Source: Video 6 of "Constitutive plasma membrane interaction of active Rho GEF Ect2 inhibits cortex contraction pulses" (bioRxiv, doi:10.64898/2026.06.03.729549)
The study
The authors express variants of Ect2, a RhoA guanine nucleotide exchange factor that is normally nuclear in interphase, in adherent human U2OS osteosarcoma cells, and film Rho activity and myosin at the cell surface facing the glass.

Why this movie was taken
It images the activator, Rho activity and myosin in one living cell. The cell expresses ΔN-Ect2, a constitutively active form lacking the N-terminal autoinhibitory region and nuclear localization signal (green); a Rho activity sensor, mCitrine-2xRBD, which moves from the cytosol to the plasma membrane when it binds active Rho (blue); and mCherry-Myosin-IIA (magenta). The caption gives an EGFP tag on Ect2, but the methods also describe a far-red version, so the tag is unsure; the colours are false colours. Single panel, TIRF microscopy, so only signal close to the glass is seen. 3 frames per min (20 s apart), 99 frames, clock 00:00 to 32:40 min:sec. Scale bar 20 µm.

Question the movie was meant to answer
How are active Ect2, Rho activity and myosin distributed relative to one another at the attached cell surface, and how does this change, if at all, over time?

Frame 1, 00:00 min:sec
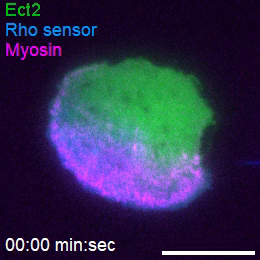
RhoA at the plasma membrane switches on when a GEF such as Ect2 loads it with GTP. Active RhoA then drives formin-mediated actin assembly and, through ROCK, myosin-II activation, producing a contractile cortex. Ect2 normally waits in the interphase nucleus and is used mainly at cytokinesis, when it is recruited to the equatorial membrane. ΔN-Ect2 lacks both its autoinhibition and its nuclear localization signal, so it can reach the cortex unrestrained. The experiment asks whether Rho activity and myosin simply follow the activator, or whether the network organizes itself differently.

At the start, this cell is already polarized, and not in the way a simple activator-to-target map predicts. Ect2 fills one side of the attached surface as a smooth, dense zone. The Rho sensor and myosin-IIA concentrate together on the opposite side, where myosin forms clusters, densest near the cell margin. Each domain is bright where the other is dim, so loss of contact with the glass cannot by itself explain the separation. At the boundary the signals overlap, with some Rho sensor reaching into the Ect2 side beyond the dense myosin. Possibly contractile cortex excludes Ect2, or Rho activity outlasts or trails its activator; one frame cannot distinguish these, nor membrane-bound from nearby cytosolic Ect2.

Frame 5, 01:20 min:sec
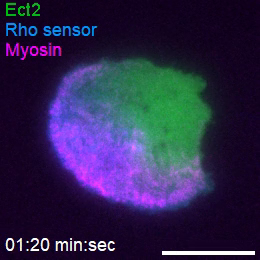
The Rho–myosin domain is spreading along one flank of the cell into territory that Ect2 held, so the polarity is mobile rather than fixed. Over 80 s, myosin-IIA on this flank grows from a thin marginal rim into a broader band, while neighbouring Ect2 thins. Ect2 also dims elsewhere, mostly within the first 20 s and perhaps from bleaching, but the local rise in myosin argues for real replacement.

Rho sensor is already present in this flank where myosin is still sparse, which fits Rho activity leading and ROCK-driven myosin assembly following. At the other end of the boundary, by the concave margin, myosin weakens and Ect2 reaches slightly further. Gain at one end and loss at the other hint that the pattern is starting to turn around the cell. A bright myosin focus at the boundary stays put, so the cell itself is not rotating.

Ect2 may ignite Rho at the advancing front, with slower inhibition shutting Rho down behind it. But Ect2 is lost as Rho sensor is gained, so its amount at the membrane does not set the output; what displaces it remains open.

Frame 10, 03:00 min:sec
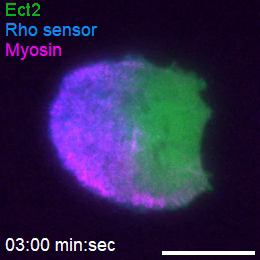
The Rho–myosin domain is now clearly turning around the cell as a wave: its boundary with Ect2 has swung by roughly a tenth of a turn in 100 s, while the cell outline and the myosin streak near the pivot stay put. Gain and loss proceed together and steadily. Along the advancing flank, Rho sensor and then dense myosin-IIA fill former Ect2 territory; at the opposite end, toward the concave margin, both fade and Ect2 refills.

The order within the wave supports Rho leading myosin. The newly invaded flank is rich in Rho sensor relative to myosin, whereas the trailing margin keeps a myosin-rich rim after Rho sensor has declined, as expected if minifilaments disassemble slowly.

Ect2 returns among this leftover myosin, which argues against myosin alone excluding it. Ect2 more closely mirrors Rho activity, so perhaps active Rho, or something downstream such as actin, triggers Ect2's release, and the membrane reloads once Rho falls. A mirror image alone does not show which drives which; causality remains untested here.

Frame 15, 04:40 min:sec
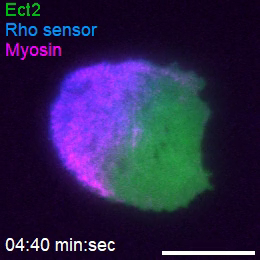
The Rho–myosin wave keeps turning the same way, and its trailing end now clears faster than its dense front advances. The leftover myosin-IIA rim near the concave margin, which outlasted Rho activity, fades progressively and is almost gone within about 80 s, so Ect2 now holds that flank. Loss of Rho–ROCK drive probably lets these minifilaments disassemble in place.

Just behind the retreating domain, a small inner zone is dim in all three signals. Perhaps Ect2 reloads only after a delay, which would help keep the wave one-way, although locally looser contact with the glass could look the same.

Ahead of the front, Rho sensor overlaps Ect2 in the interior where myosin is sparse, again fitting Rho leading. At the cell edge, however, a thin myosin rim extends well past the dense domain into Ect2-rich cortex. This qualifies the simple Rho-then-myosin order: the margin may assemble myosin at lower Rho activity. The pivot streak and cell outline barely move, so signalling is travelling through a stationary cell.

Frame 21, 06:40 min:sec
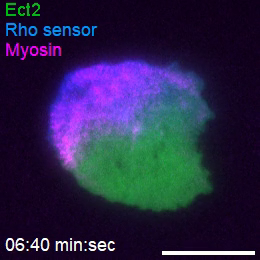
The Rho–myosin wave has swung roughly another tenth of a turn in two minutes, close to its earlier pace of about 20° per minute; if this holds, a full circuit would take about 18 min. The dense domain now bends around the stationary myosin streak, which sits near the wave's pivot, perhaps like the core of a spiral wave.

At the trailing end, Ect2 spreads into the interior first, while myosin-IIA persists at the margin and is lost later. The zone that was dim in all three signals has mostly refilled with Ect2, supporting delayed reloading. A small fixed spot stays dim, so looser contact probably explains that part.

Ahead of the dense front, Rho sensor rises within Ect2-containing interior toward the upper end of the concave margin, with little myosin yet, while the thin marginal myosin rim thickens into a band. The overlap means that Ect2 is available where Rho switches on. However, Ect2 declines as Rho sensor rises rather than clearly afterwards, so Ect2 loss could be feedback from Rho or could accompany Rho activation for another reason.

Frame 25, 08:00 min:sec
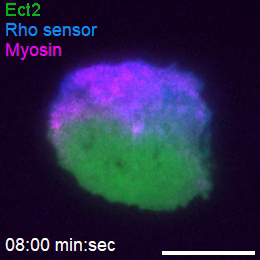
The Rho–myosin wave continues in the same direction. Its trailing end retreats by roughly a thirteenth of a turn in 80 s, close to its earlier pace. The leftover myosin-IIA patch at that margin is lost progressively, and Ect2 reloads from the interior outward. A dusky band, low in all three signals, now borders the advancing Ect2. Because this gap has moved with the tail, it supports a delay in Ect2 reloading better than a fixed contact defect.

At the front, Rho sensor spreads into Ect2-rich cortex beside the concave margin, with patchy myosin following. The wave is thus re-entering a flank it vacated minutes ago, so that cortex has regained excitability. Some myosin also appears further ahead, at the lower lip of the concavity. The pivot streak brightens in place.

The concavity itself partly fills, by about 2 µm, with myosin-poor edge, so the outline is not wholly stationary: probably local protrusion, or an edge settling onto the glass.

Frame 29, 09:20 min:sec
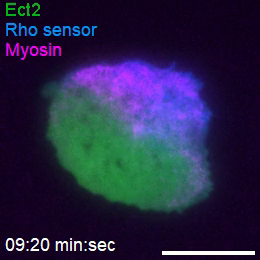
The Rho–myosin wave keeps turning at about the same pace, its tail retreating nearly another tenth of a turn, and the cell edge now responds behind it. On the vacated flank, marginal myosin-IIA fades progressively while Ect2 reloads outward, about half a minute after Rho sensor falls. Where Rho sensor has just declined at the margin, a faint, Ect2-containing lobe pushes out late in the interval. Probably falling ROCK-driven tension releases the edge to protrude, though it may simply be settling onto the glass.

At the front, myosin fills cortex beside the concave margin that was previously Rho-rich but myosin-poor, supporting Rho before myosin. Ect2 declines there as Rho sensor and myosin build, so this region does not show Rho acting before Ect2 loss begins. Further ahead, patchy myosin spreads along the margin within Ect2-rich cortex, so the edge still runs ahead of the interior. The pivot streak dims again.

One dark patch near the tail has stayed put, so looser contact explains that spot even though the wider Ect2-poor gap moves with the tail.

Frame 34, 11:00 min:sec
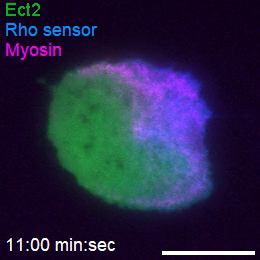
The Rho–myosin wave turns about a tenth of a circuit in 100 s, and its tail sweeps the interior faster than the margin. Inside, Ect2 reclaims cortex up to the pivot streak. Along the edge, Rho sensor drops out first and a myosin-IIA rim persists, thinning progressively, so minifilaments probably disassemble more slowly there.

A dusky band, low in all three signals, now lies in cortex that was myosin-rich at 09:20, while several small dark spots stay fixed. This adds to the case for a delay in Ect2 reloading, separate from contact defects.

At the front, Rho sensor builds within the still Ect2-containing interior, with only sparse myosin, while marginal myosin strengthens and extends around the edge. The signals cross gradually, Ect2 falling as Rho sensor rises, so the overlap shows activator present where Rho switches on but not which change comes first.

The faint lobe has shrunk to a remnant, so the protrusion I proposed was transient at best; it withdrew or lifted from the glass.

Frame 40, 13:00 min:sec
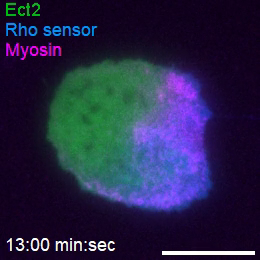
The Rho–myosin wave advances by about an eighth of a circuit in two minutes, and its tail at the margin now catches up with the interior. The myosin-IIA rim left along the upper edge is lost progressively, while Ect2 reloads behind it. The last dense myosin in the tail is a compact, Rho-poor cluster, as expected if minifilaments outlast Rho activity; local contraction might also condense it. The dusky band between this tail and refilled Ect2 has moved forward while dark spots behind it stay fixed, strengthening the case for delayed reloading.

At the front, interior cortex that was Rho-rich but myosin-poor at 11:00 gains patchy myosin as Ect2 thins, so here myosin lags Rho by roughly two minutes. Rho sensor meanwhile enters the Ect2-rich interior beyond, and marginal myosin reaches further along the lower edge.

The domain still wraps around the stationary streak, and its tail is approaching the concave margin, whose lower end it left early in the movie, consistent with a circuit of roughly 17–18 min.

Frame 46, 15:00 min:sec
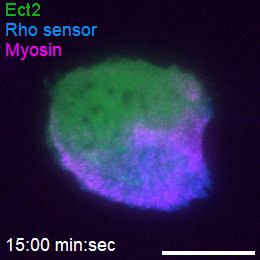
The Rho–myosin wave turns roughly another ninth of a circuit in two minutes. Its tail reaches the concave margin's upper end. At 00:00 the tail lay at the lower end of that concavity, so it has nearly closed its first lap, which points to a circuit of about 17 min. Ect2 refills the cortex between the upper edge and the pivot streak, which was Rho- and myosin-rich at 13:00. The Rho-poor myosin-IIA cluster there shrinks from its rear and fades steadily, favouring minifilament disassembly over the condensation I raised earlier.

At the front, marginal myosin thickens and climbs the far flank, while Rho sensor and then patchy myosin invade the interior. Just ahead of the dense domain, small patches rich in both Ect2 and Rho sensor are visible from about 14:00 and remain at 15:00, with myosin moving in around them. Such co-enrichment would suit local positive feedback, with active Rho helping retain its activator, though patchy contact could equally produce it. The streak's inner tip stays put as the domain swings around it.

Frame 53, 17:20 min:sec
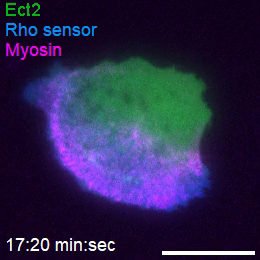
The Rho–myosin wave turns by roughly an eighth of a circuit in 140 s, and its front climbs the margin toward the cell's upper end. Marginal myosin-IIA thickens steadily, while Rho sensor and then diffuse myosin spread through the interior behind it as Ect2 thins. Along the concave margin, the tail's isolated myosin cluster disappears by about 16:00 and Ect2 fills this edge, leaving myosin only at its lower end. The dense domain beside the pivot thins to a narrow streak, whose tip stays put.

A lobe swells beyond the front from about 15:40, where a faint remnant already lay, and reaches roughly 6 µm past the cell body. It first carries Ect2 as well as Rho sensor, then becomes Rho-rich and Ect2-poor, and myosin enters from its base by 17:00–17:20. Probably pressure from the arriving contraction inflates a bleb-like protrusion, later recruiting myosin; settling onto the glass remains possible, and cytosolic sensor may contribute.

The patches rich in Ect2 and Rho sensor persist in place throughout the interval, which suits patchy contact or a stable local site better than transient feedback.

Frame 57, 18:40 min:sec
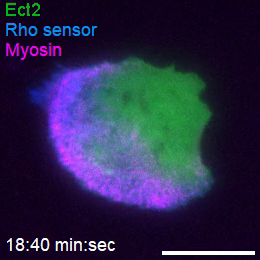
The Rho–myosin wave turns by about a tenth of a circuit in 80 s while its dense part narrows into a crescent along the margin. At the front, Rho sensor and then myosin-IIA thicken along the upper flank and extend onto the upper edge. The Rho-rich lobe there shrinks to spiky remnants as the cortex at its base becomes myosin-dense. Swelling, myosin entry, then withdrawal fits my bleb-like reading, with actomyosin probably pulling the membrane back, though lifting from the glass remains possible.

At the tail, the lower lip of the concave margin loses Rho sensor and regains Ect2 while a small myosin cluster lingers beside it, then fades. The pivot streak fades too.

Behind the crescent, the interior resets abruptly. Between 18:00 and 18:20, within one frame, Ect2 jumps up and Rho sensor drops by about a fifth there, while diffuse myosin and the outline do not jump. The wave alone turns too slowly for this, and opposite steps in two signals argue against simple refocusing, so the inner cortex perhaps switches state almost together. Myosin's lack of response fits its slower turnover. The co-enriched patch brightens at the same moment and then shifts a few micrometres, so fixed contact is not a full explanation for it.

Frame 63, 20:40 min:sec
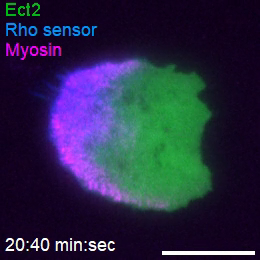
The Rho–myosin wave keeps turning, but its two ends now behave differently: the tail clears quickly while the front broadens inward as well as advancing. Along the lower edge, Rho sensor drops out first, leaving a myosin-IIA-rich rim that thins steadily, and Ect2 fully reoccupies the lower lip of the concave margin. Ect2 also fills the interior behind this rim, confirming that the interior resets before the edge. Probably marginal minifilaments are more stable, or low Rho activity persists there.

At the front, upper-flank cortex that held Rho sensor with some Ect2 becomes dense in both Rho sensor and myosin, as Ect2 thins, and the domain extends roughly 5 µm along the upper edge. The front stays relatively Rho-rich and the tail myosin-rich, the expected order if myosin responds with delay.

The co-enriched patch vanishes by 19:20 as Rho falls around it, so it was probably linked to the wave rather than to fixed contact. The former lobe remains only as thin Rho-sensor-bearing threads, possibly retraction fibres.

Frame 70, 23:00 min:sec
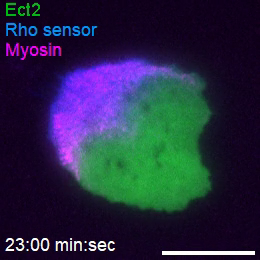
The Rho–myosin wave keeps turning, but its tail now outpaces its dense front at the margin: the myosin tail sweeps about a fifth of a circuit in 140 s. The myosin-IIA-rich rim along the lower edge thins steadily and disappears, and Ect2 refills right out to the margin, so whatever kept that rim behind was only delaying its reset.

Inside, the crescent thickens into a wedge whose tip stays near the diffuse mixed patch seen at 20:40, while its two sides swing around it. With the old streak gone, this looks like a spiral-wave core, implying that the pivot needs no persistent myosin structure. The sides differ: the tail is a sharp step with myosin along it, whereas the front grades through a dusky band of Rho sensor and reduced Ect2, as expected if Rho leads myosin.

From about 22:00, thin myosin races roughly 10 µm along the upper edge ahead of the dense front. It lies just inside a fringe that dims and smooths as Ect2 leaves it. The outer edge does not draw back and in places eases outward by up to about 1 µm, so any tension from this early myosin is not yet enough to retract it.

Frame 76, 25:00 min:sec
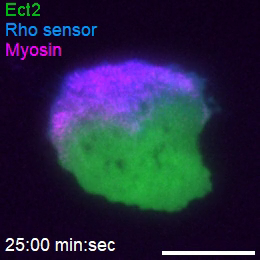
The leading side of the Rho–myosin wave now outpaces its tail, reversing the last interval: the dense front moves about an eighth of a circuit along the upper edge in two minutes, and the tail roughly half that. The thin myosin-IIA strip that had raced ahead fills in steadily to a band several micrometres deep, rich in Rho sensor, while Ect2 dims beneath it. At this edge, sparse myosin thus again precedes strong Rho accumulation, unlike the interior, where Rho sensor still leads into Ect2-containing cortex.

At the tail, Ect2 refills the interior first, leaving a Rho-poor myosin cluster at the margin that shortens from its rear, probably slow minifilament disassembly. The wedge tip keeps its place with all three signals mixed, supporting a spiral-like pivot.

Beyond the front, spiky Rho-sensor-bearing projections appear at the concave margin's upper corner by 25:00 as thin myosin lines the edge. They reach past the former outline, and the nearby edge has moved outward by about 1 µm, so this is probably new protrusion, perhaps bleb-like and pressed out by contraction behind it, rather than fibres left by retraction. An edge settling onto the glass could look similar.

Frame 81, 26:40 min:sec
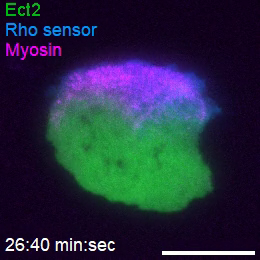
The Rho–myosin wave keeps turning, with front and tail now moving at similar speeds, each by roughly a twelfth of a circuit in 100 s. The front takes about 19 min to return to the concave margin's upper end, slightly longer than the tail's laps of about 17 min. The Rho-rich domain has therefore narrowed, from about 43% of the attached surface at 08:00 to about a third now.

At the front, Rho sensor spreads through Ect2-containing interior with little myosin, while the thin marginal myosin-IIA rim thickens as far as the concave corner. At the tail, Ect2 refills the interior up to the dense domain and the Rho-poor myosin cluster fades in place, again favouring disassembly. The wedge tip barely moves, as a spiral core would.

The spiky fringe at the concave corner fills with Rho sensor and broadens while myosin stays inside it, which strengthens the case for bleb-like protrusion. On the vacated flank the edge eases outward slightly and a faint Rho-sensor-bearing lobe appears, possibly from falling tension.

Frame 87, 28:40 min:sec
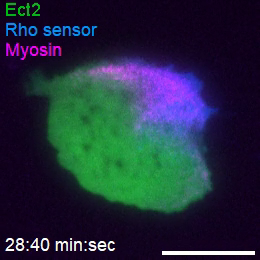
The tail of the Rho–myosin wave now sweeps the interior faster than the front advances, roughly a seventh of a circuit against a twelfth in two minutes, while the wedge tip holds its place like a spiral core. Ect2 reloads the interior up to a dusky band beside the wedge. At the upper edge, Rho sensor drops first and the remaining myosin-IIA thins in place as Ect2 rises among it, again arguing that myosin alone does not exclude Ect2.

At the front, Rho sensor and then myosin thicken beside the concave margin, while sparse myosin skips ahead to its lower lip from about 27:40. The concavity partly fills, as it did around 08:00, supporting a lap near 20 min and edge movements tied to wave phase.

The faint lobe on the vacated flank extends to about 5 µm, mostly by 28:00, gaining Ect2 as Rho sensor fades and lacking evident myosin. Falling tension probably lets this edge protrude, although cytosol entering a lobe settling onto the glass remains possible.

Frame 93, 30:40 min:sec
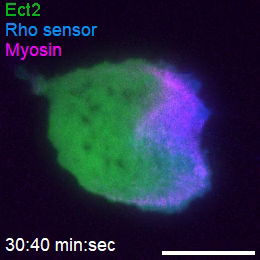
The Rho–myosin wave is crossing the concave margin again, with its leading edge strung out along the cell border. Marginal myosin-IIA, sparse at the lower lip at 28:40, thickens steadily and extends about a fifth of a circuit along the lower edge, while the dense interior front moves only about a ninth. Between them, a pocket of interior loses Ect2 while gaining Rho sensor, with little myosin yet. The interior thus still shows Rho leading myosin, whereas the margin probably assembles myosin at lower Rho activity.

The tail retreats roughly a tenth to a seventh of a circuit along the upper edge. Ect2 refills behind it, leaving a compact, Rho-poor myosin streak; slow disassembly or local contraction could explain this. The wedge tip stays put. The overall pattern most resembles that near 12:00, so the state as a whole repeats after nearly 19 min.

The lobe on the vacated flank narrows in its outer part from about 29:00, and a thin thread reaches about 3 µm farther out from 30:20 while the Ect2-bearing base remains. Unlike on the first lap, the protrusion is thus remodelled rather than simply lost.

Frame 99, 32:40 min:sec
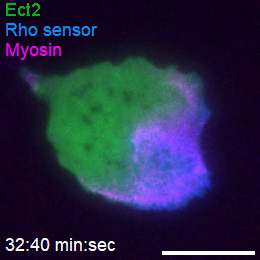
The Rho–myosin wave completes its takeover of the pocket beside the concave margin. There, Ect2 thins as Rho sensor rises, then diffuse myosin-IIA spreads in from about 31:40, leaving only a small Rho-rich, myosin-poor centre. This again gives a myosin lag of one to two minutes. The interior front sharpens into a step running from the pivot to the lower edge, while marginal myosin still runs ahead. The pivot barely moves.

At the tail, Ect2 refills the interior, and a thin myosin arc inside the edge fades in place, favouring disassembly over contraction. Ect2 also appears outside this arc. The tail nears the concave margin's upper end, which it reached around 15:00, suggesting a lap of roughly 18 min.

The thread on the vacated flank keeps its length but thickens, and gains Rho sensor and then myosin, most strongly after 31:20. The main front is still far from this flank, so actomyosin here probably assembles in response to a local cue, perhaps in preparation for withdrawing the process.

Overall, Ect2 and Rho–myosin remain largely complementary and cross over at the front. Ect2 igniting Rho before delayed inhibition removes it could give this pattern, but so could Rho switching on where Ect2 is being lost for another reason; causality remains untested here.

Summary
RhoA loaded with GTP by a GEF such as Ect2 drives formin-mediated actin assembly and ROCK-dependent myosin-II activation. In this cell, constitutively active ΔN-Ect2 does not produce uniform contractility. A domain rich in Rho sensor and myosin-IIA lies opposite an Ect2-rich domain at 00:00, and by 03:00 it is clearly turning around the cell as a wave. It keeps one direction to 32:40, at about 20° per minute, and completes about one and three-quarter laps. The whole pattern repeats after about 17 min at first and nearly 19 min later. The front slows more than the tail (laps of up to 20 against about 17–18 min), so the Rho-rich share of the attached surface shrinks from about 43% to about a third or less. The cell body does not turn, so the signalling state travels, not the cell.

In the interior, Rho sensor rises as Ect2 falls, the two crossing within about 20 s, and myosin follows about a minute later. At the tail, Rho sensor falls first, Ect2 returns about half a minute later, and leftover myosin fades about a minute after Rho. Possibly Ect2 ignites Rho and delayed negative feedback removes Ect2, but this order does not show it.

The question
The movie answers the question clearly for distribution and change, and only partly for mechanism. Ect2 and Rho sensor are nearly antiphase: the activator is most abundant where its output is low, at 00:00, 08:00, 15:00, 25:00 and 32:40. Rho sensor and myosin mostly coincide, but Rho sensor overlaps residual Ect2 ahead of interior myosin (08:00, between pivot and concave margin), and Rho-poor myosin persists at the tail (25:00). In the paper's companion movie, active GEF-H1 instead pulses in place together with Rho, whereas a second Ect2 cell shows the same circling opposition. Simple mutual recruitment of activator and Rho therefore does not explain the Ect2 wave. One cell without perturbation cannot show what removes Ect2, and TIRF cannot fully separate membrane-bound Ect2 from nearby cytosolic Ect2 or from changes in contact.

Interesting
First, the wave turns about an interior point that stays within several micrometres, even after the myosin streak there fades (25:00, 32:40). This resembles a spiral-wave core, but any single wave circling the margin needs some such pivot, so the core need not drive it. In frog oocytes, Ect2 that cannot enter the nucleus produces spiral waves when combined with the RhoGAP RGA-3/4, which chases Rho through F-actin [PMC9206115]; a similar inhibitor here is a guess. Brief optogenetic Rho activation to shift the pivot, and actin or GAP perturbation, would test it. The abrupt interior reset at 18:20, when Ect2 jumps and Rho sensor drops within one frame, is unexplained.

Second, thin marginal myosin runs ahead of the interior front (00:00, 32:40) and outlasts Rho activity at the tail by about a minute and a half. The edge may assemble myosin at lower Rho activity and disassemble it slowly. The pattern is clear, the cause unknown. Separate-channel time courses, myosin FRAP and graded ROCK inhibition would help.

Third, edge shape follows wave phase: the concavity fills by about 2 µm as the front arrives (08:00, 28:40), and a lobe extends from the vacated flank after the tail passes, later drawing out a thread that gains Rho sensor and myosin (32:40). Contraction may drive local pressure and its decline may release the edge. In the paper's confocal movie the body of another such cell leans back and forth as myosin circles its base, so changes in contact remain possible. Combined TIRF and confocal imaging with a membrane marker would distinguish protrusion from settling, and blebbistatin would test myosin's role.

